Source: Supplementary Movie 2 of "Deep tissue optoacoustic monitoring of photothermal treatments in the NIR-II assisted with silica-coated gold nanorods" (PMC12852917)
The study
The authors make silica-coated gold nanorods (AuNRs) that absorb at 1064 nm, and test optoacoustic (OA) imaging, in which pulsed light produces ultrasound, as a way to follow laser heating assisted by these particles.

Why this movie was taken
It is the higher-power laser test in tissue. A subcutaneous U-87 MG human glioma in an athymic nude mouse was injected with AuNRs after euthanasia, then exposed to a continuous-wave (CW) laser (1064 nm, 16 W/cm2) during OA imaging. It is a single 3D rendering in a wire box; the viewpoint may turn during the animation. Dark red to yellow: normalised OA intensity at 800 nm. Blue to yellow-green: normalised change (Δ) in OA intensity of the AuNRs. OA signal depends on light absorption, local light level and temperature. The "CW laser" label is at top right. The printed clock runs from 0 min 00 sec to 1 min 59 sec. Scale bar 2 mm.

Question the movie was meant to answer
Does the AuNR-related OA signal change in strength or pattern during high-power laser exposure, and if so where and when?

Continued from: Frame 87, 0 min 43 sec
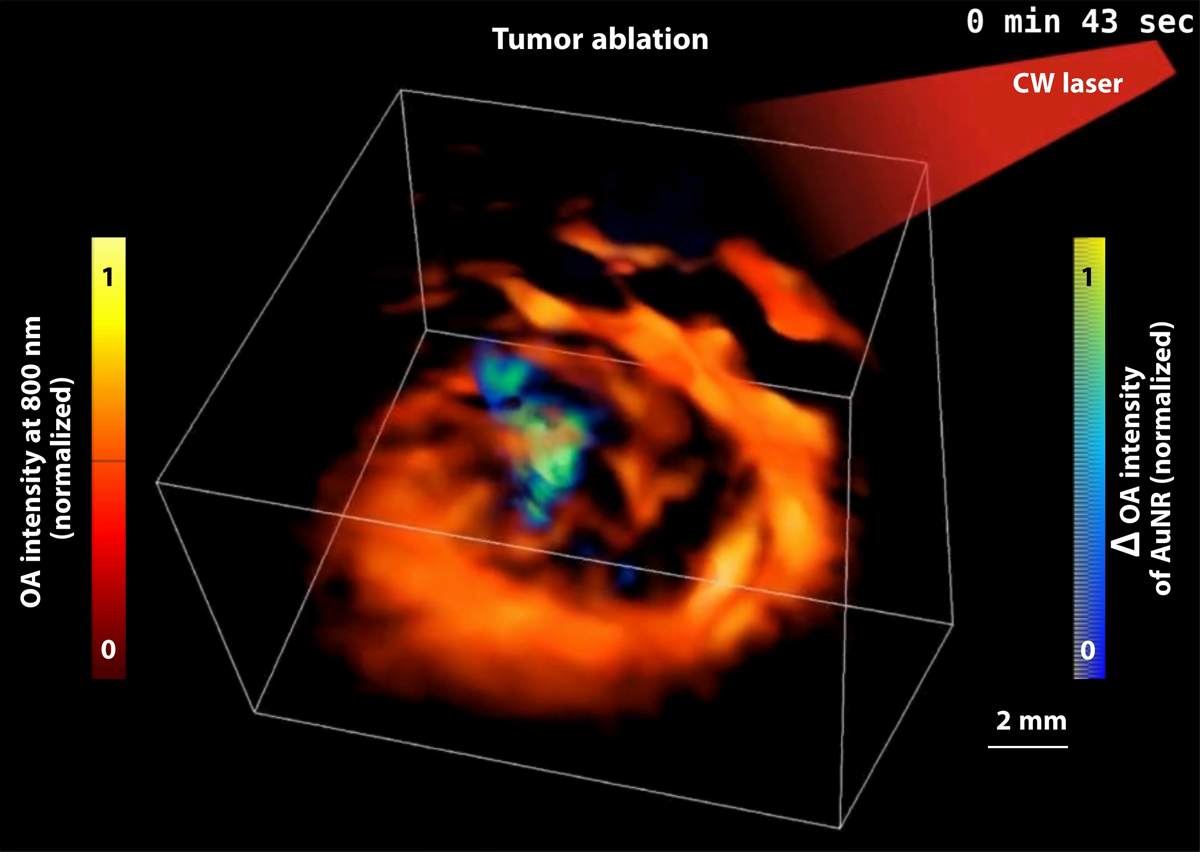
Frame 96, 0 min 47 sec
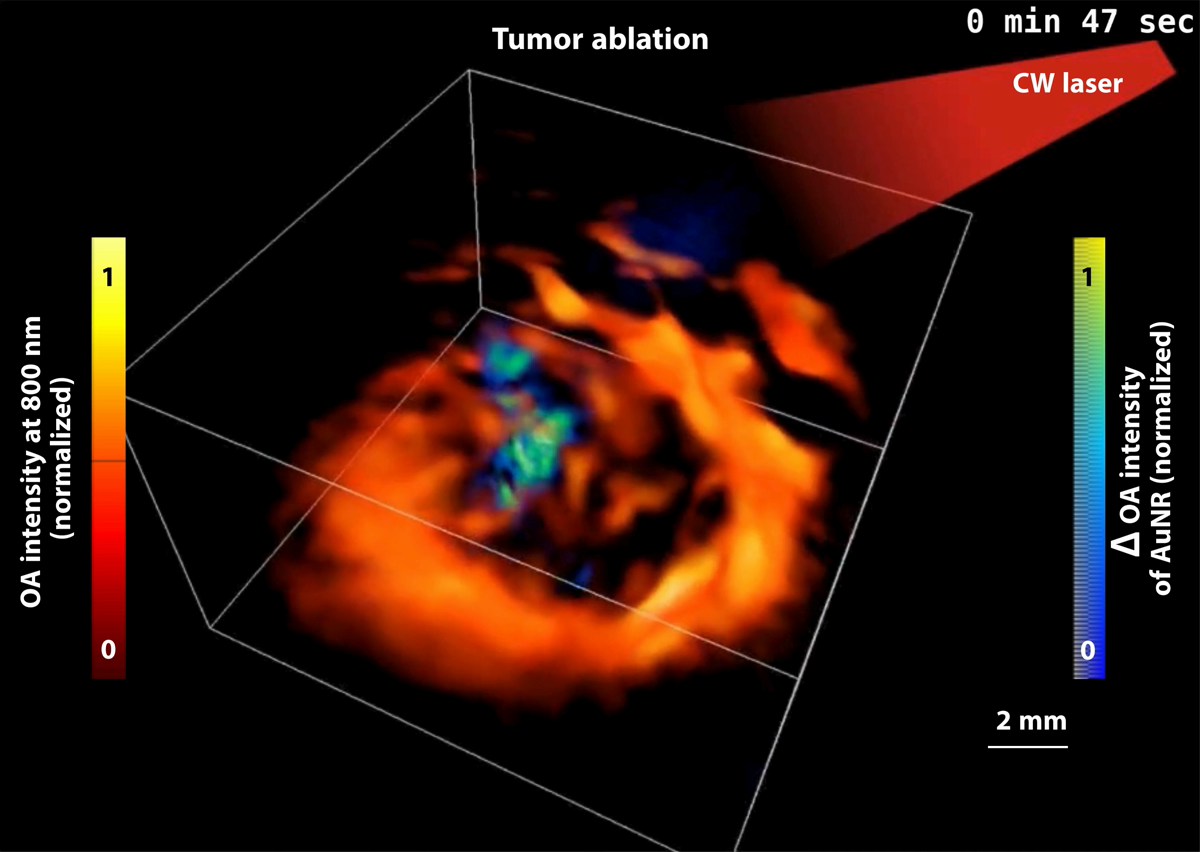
The nanorod deposit no longer gains AuNR signal 27 seconds into the apparent exposure, and may be starting to lose some. The stronger lobe slips gradually from high to middle mid-scale values and becomes patchier, with low-level gaps toward its tapering end, while the weaker lobe keeps its mid-level centre but looks slightly smaller. Reshaping of the hottest nanorods, reducing their 1064 nm absorption, could begin this way. However, the view is still turning and less 800 nm signal blends into the lobe, so the gain I suggested at 43 seconds may have been partly overlap, and this loss may be too.

The low-level haze beyond the shell strengthens steadily, while one small spot across the cavity disappears and the other dims. This contrast argues against a uniform signal rise. The haze could be superficial tissue warming where light enters, or a changing background; its separation from the deposit gives no evidence of nanorods migrating there.

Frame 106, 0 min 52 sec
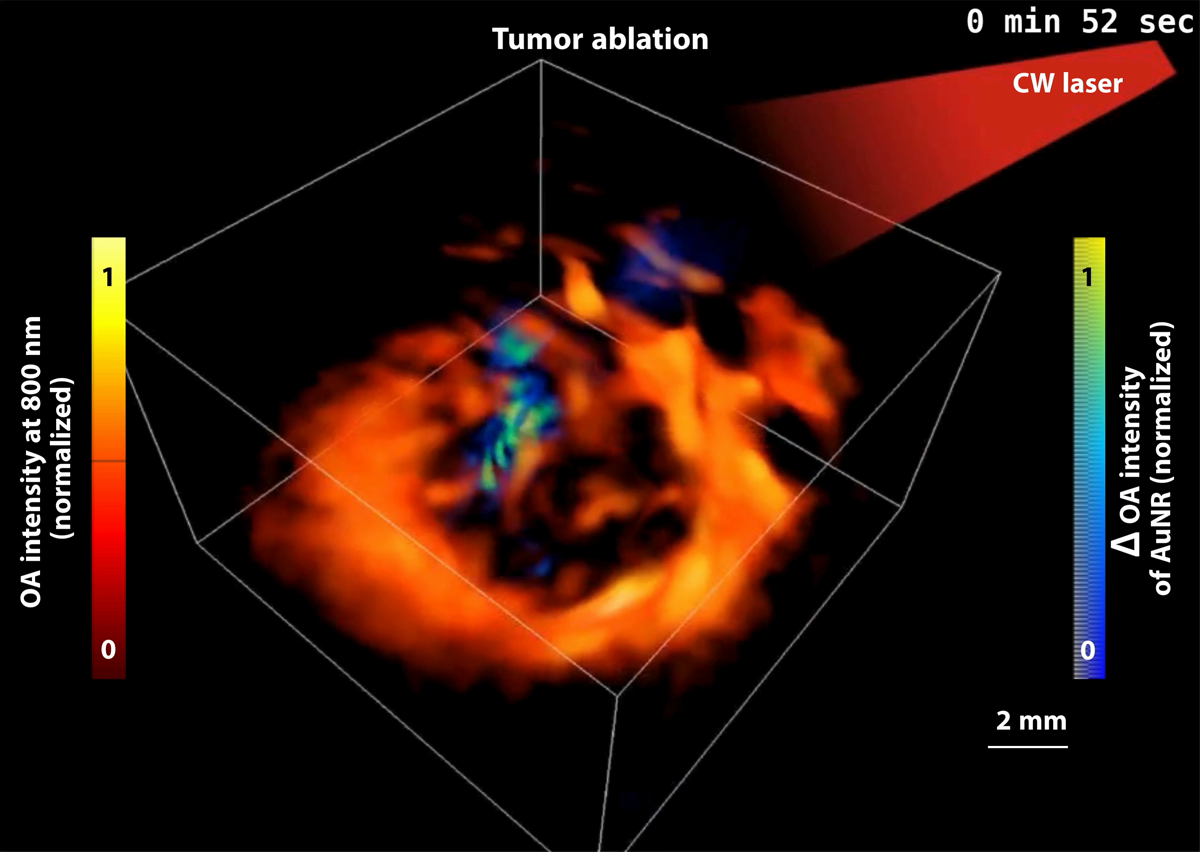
The nanorod deposit changes its internal pattern abruptly at about 48 seconds, 28 seconds after the beam appeared. Within half a second to a second, gaps open in the smooth stronger lobe and split it into mid-level strands. The view turns only slightly during that step, so rotation cannot explain it. The lobe then narrows and declines more slowly to 52 seconds, which the turning view may exaggerate. The weaker lobe's centre falls only a few percent.

With the beam still drawn, simple cooling is an unlikely cause. Gradual nanorod reshaping should dim the hottest regions progressively, so a sudden rearrangement points rather to something mechanical or optical: shrinking or coagulating tissue, gas forming, or altered sound speed misaligning the signal with its baseline. In OA imaging of another post-mortem mouse under heating, anatomy also appeared distorted, partly through heat-altered sound speed (PMC10203775). A stepwise update of the map could sharpen the timing. Reshaping may still contribute to the slower decline.

The haze beyond the shell peaks near 50 seconds and then begins to fade, while the remaining spot across the cavity stays faint. Neither shows particles leaving the lobe.

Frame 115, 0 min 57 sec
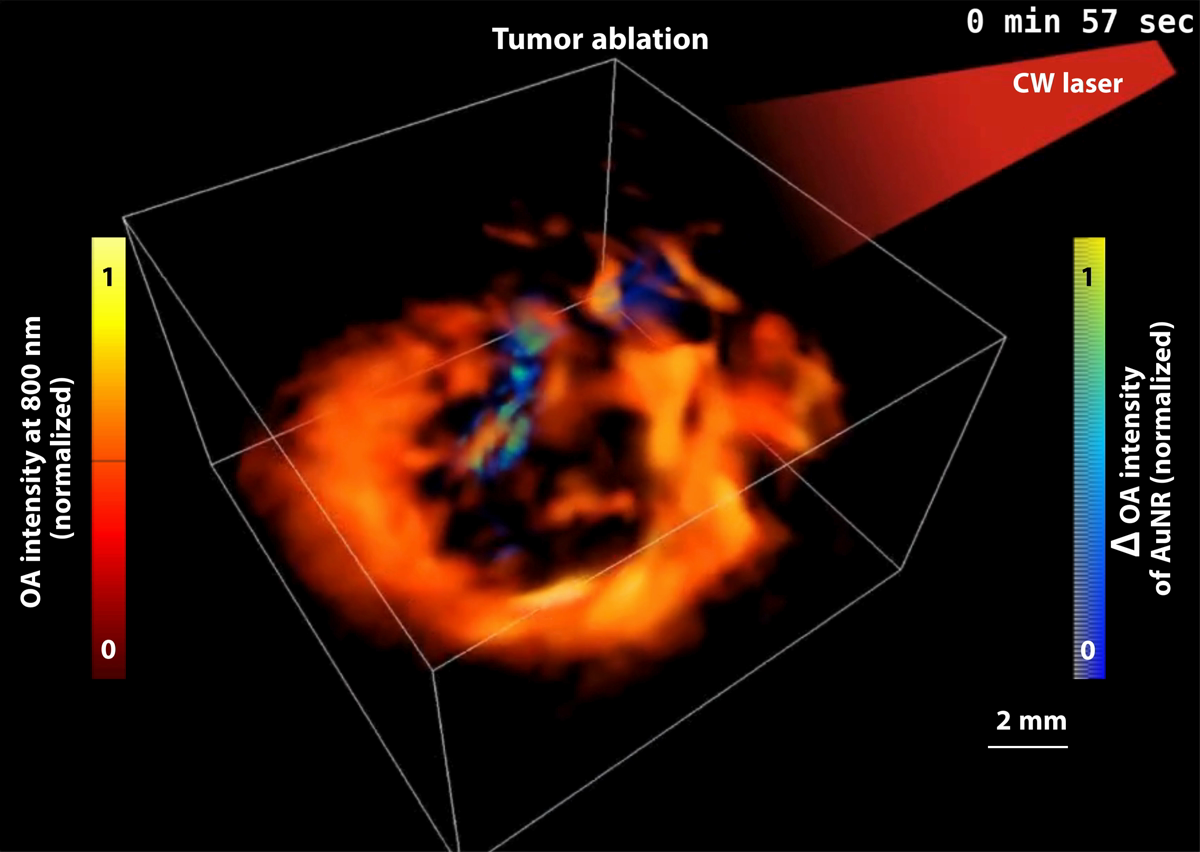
The nanorod-loaded tumour loses AuNR signal in its stronger lobe 34 to 37 seconds after the beam appeared. Displayed strength there slides from about 54 seconds and drops by about 15% within half a second at 56 seconds, too much for so small a turn of the view. Mid-level strands survive along the edges, but the middle and tapering end dim and the connection to the weaker lobe thins around one persistent mid-level spot.

Part of the decline is only apparent. A tissue strand that lay beside the lobe slides in among its AuNR strands as the view turns, so the new tissue-like centre is not evidence of a burnt-out core. The weaker lobe's duller centre is likewise blended with 800 nm signal.

The sudden part fits a local change in the tissue or its optics, such as coagulation redirecting light or structures shifting out of register, or a stepwise map update. Local loss of nanorod absorption remains plausible, but the surviving strands argue against wholesale loss. The haze beyond the shell keeps fading; overlapping strands cross it, so its decline does not track particle movement.

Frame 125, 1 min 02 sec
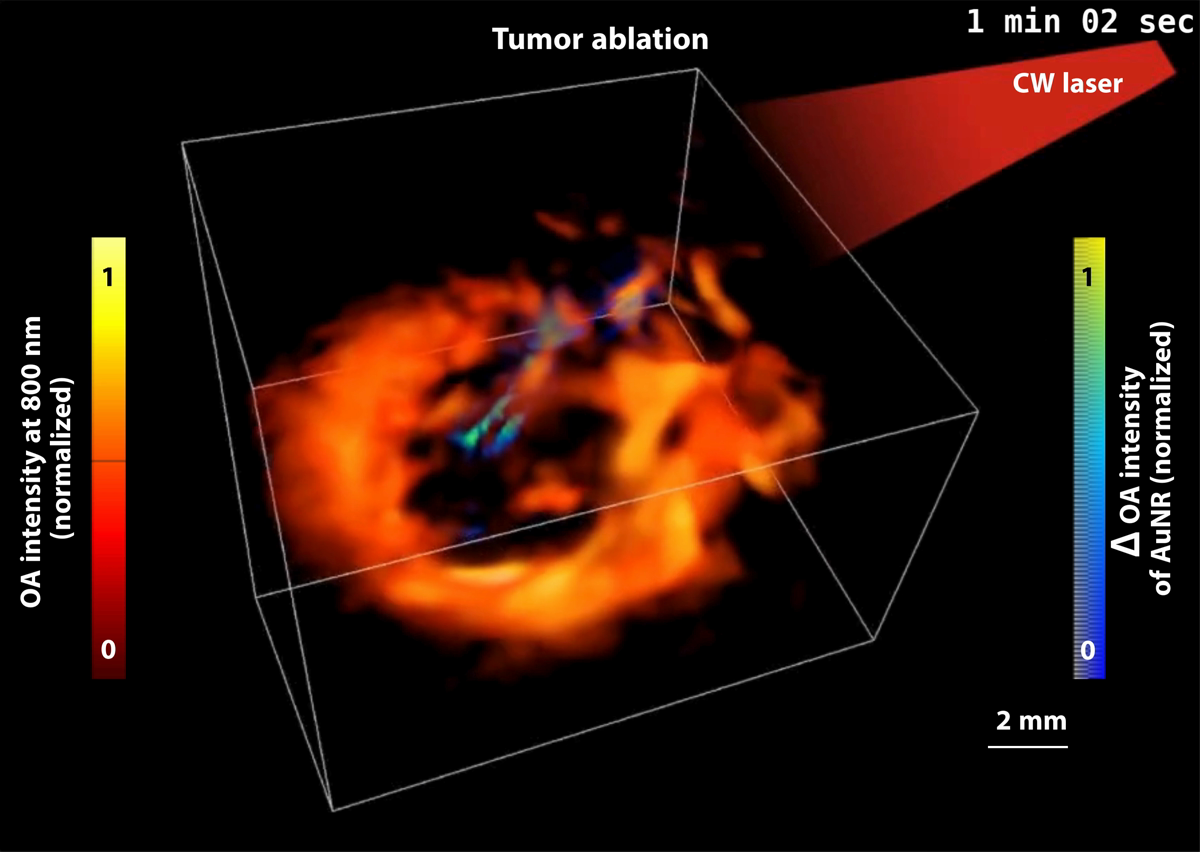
The nanorod deposit shows little demonstrable further loss 42 seconds after the beam appeared; most apparent dimming is tissue passing in front of it. The mid-level spot in the bridge between the lobes keeps its strength until about 60 seconds, then slips behind an 800 nm tissue strand and is hidden by 62 seconds. The weaker lobe turns duller as tissue signal blends over it in the same way. These nanorods are therefore covered, not shown to have stopped absorbing.

The stronger lobe's far end moves the other way. It keeps two or three compact strands, and its tip returns to mid-to-high values as 800 nm tissue slides off. Some particles there clearly still absorb under continued heating, although the gain after the drop at 56 seconds may be largely a matter of exposure to view.

The surviving strands remain separated by gaps, so the earlier change in pattern persists. The outer haze becomes fainter and lies across tissue strands, where overlap can also hide it. Nothing here establishes nanorod movement or ablation.

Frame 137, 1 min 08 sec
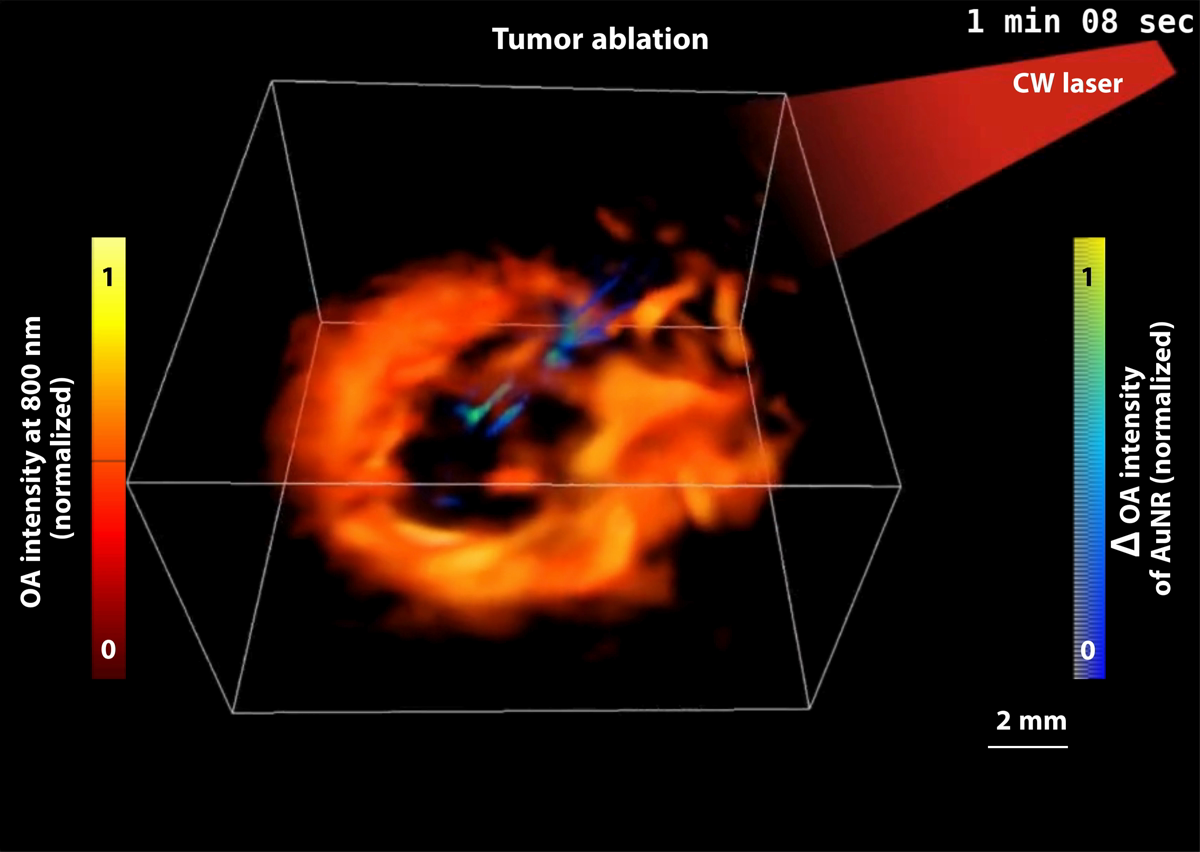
The nanorod deposit probably holds most of its remaining AuNR signal 48 seconds after the beam appeared. The mid-level spot of the bridge, hidden behind a tissue strand at 62 seconds, emerges on the strand's other side from about 65 seconds and grows clearer to 68 seconds. Its nanorods were evidently still absorbing while covered. Beside it, the weaker lobe remains greyish where 800 nm signal blends across it.

The stronger lobe keeps its compact strands and mid-to-high tip, so some nanorods apparently still absorb under continued heating. In other work, silica shells increase the thermal and optical stability of nanorods (PMC7825532), which could explain this persistence. Conduction may also be keeping the temperature nearly steady.

Low-level streaks open beyond the shell and appear to meet the weaker lobe. They lie near the fading outer haze and could be parts of it seen more nearly edge-on, so the haze may be less separate from the deposit than it looked. Because the view turns as they emerge, neither the streaks nor the slightly clearer spot across the cavity shows nanorods spreading or newly warmed tissue.

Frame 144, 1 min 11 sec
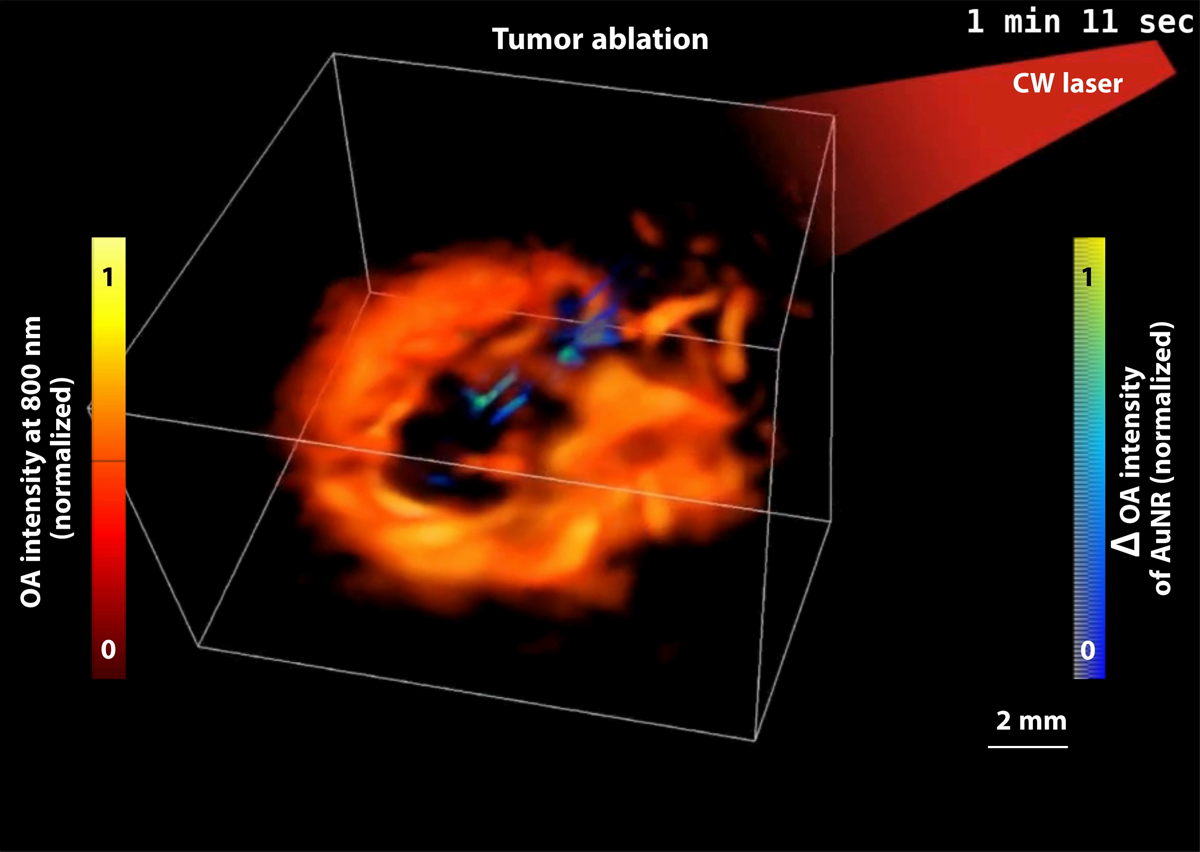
The nanorod deposit shows no clear further loss of AuNR signal 51 seconds after the beam appeared. The stronger lobe keeps its paired strands and mid-to-high tip, so heating has not abolished absorption there; a slight dulling accompanies more 800 nm overlap. The bridge node on the cavity side of the weaker lobe becomes clearer as the last tissue signal slides off it, while the weaker lobe behind it looks broader, lower and greyer. The view is turning and tissue blends in there, so that change is not evidence of lost absorption.

In typical soft tissue, heat would diffuse about 5 mm in 51 seconds, so conduction has probably warmed the shell too. Yet its 800 nm signal does not visibly rise, which suggests modest warming there or, as suspected, a fixed anatomical map. The spot across the cavity is slightly clearer, too little to show warming or nanorod spread.

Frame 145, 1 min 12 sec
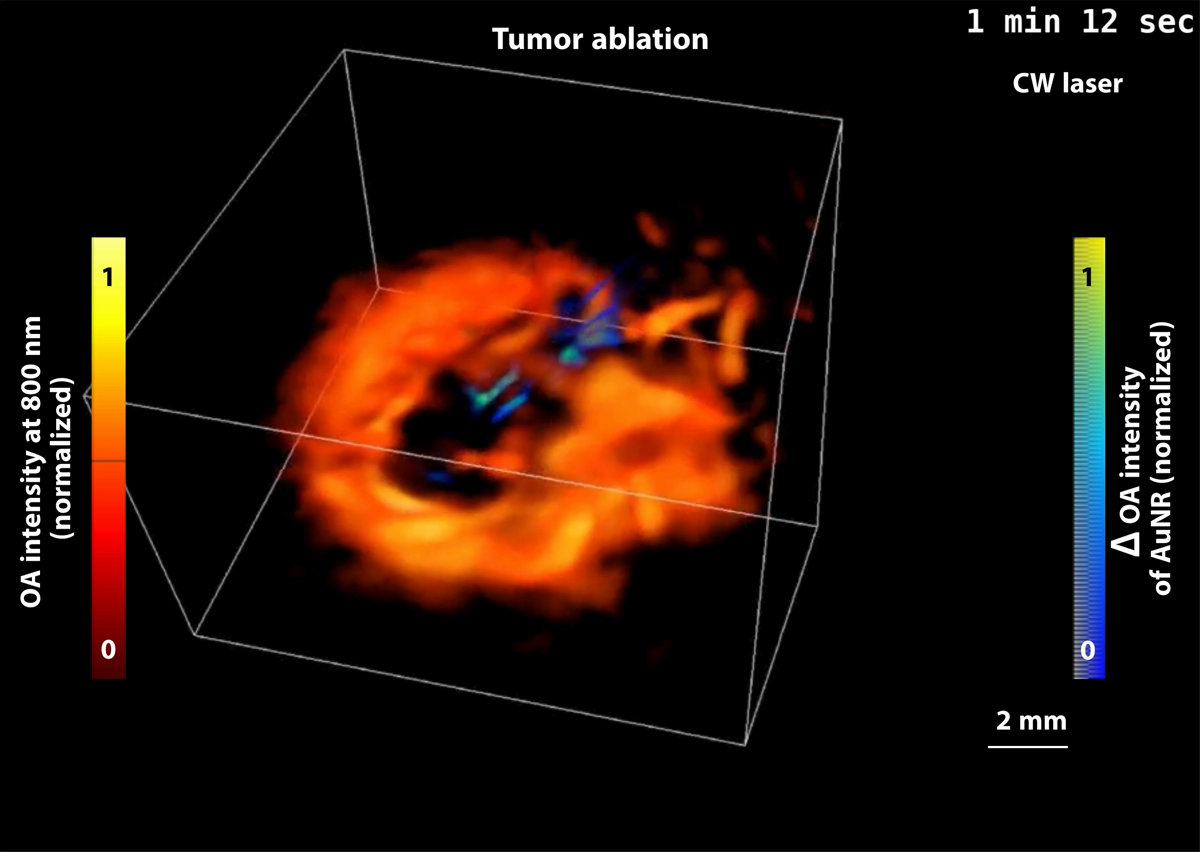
The tumour has probably just stopped being heated: the drawn beam is gone at 72 seconds, which would put the exposure at up to about 52 seconds. The nanorods show no step in AuNR signal at this moment. The stronger lobe keeps its paired strands and mid-to-high tip, and the bridge node beside the weaker lobe stays mid-level.

That is expected if the signal reflects absorption and temperature, because heat production stops at once but stored heat leaves only by conduction. In typical soft tissue, a deposit 2 to 3 mm across should lose much of its excess heat over several seconds to tens of seconds, more slowly here because its surroundings are probably warm and no blood flows. A node only about half a millimetre wide could lose any extra heat of its own within a second or so.

Cooling now offers a useful test. Signal due to warmth should fade, whereas lasting loss of nanorod absorption or altered tissue optics should leave parts of the deposit below their pre-beam level. The faint outer tissue fragments look clearer only because the beam graphic no longer covers them.

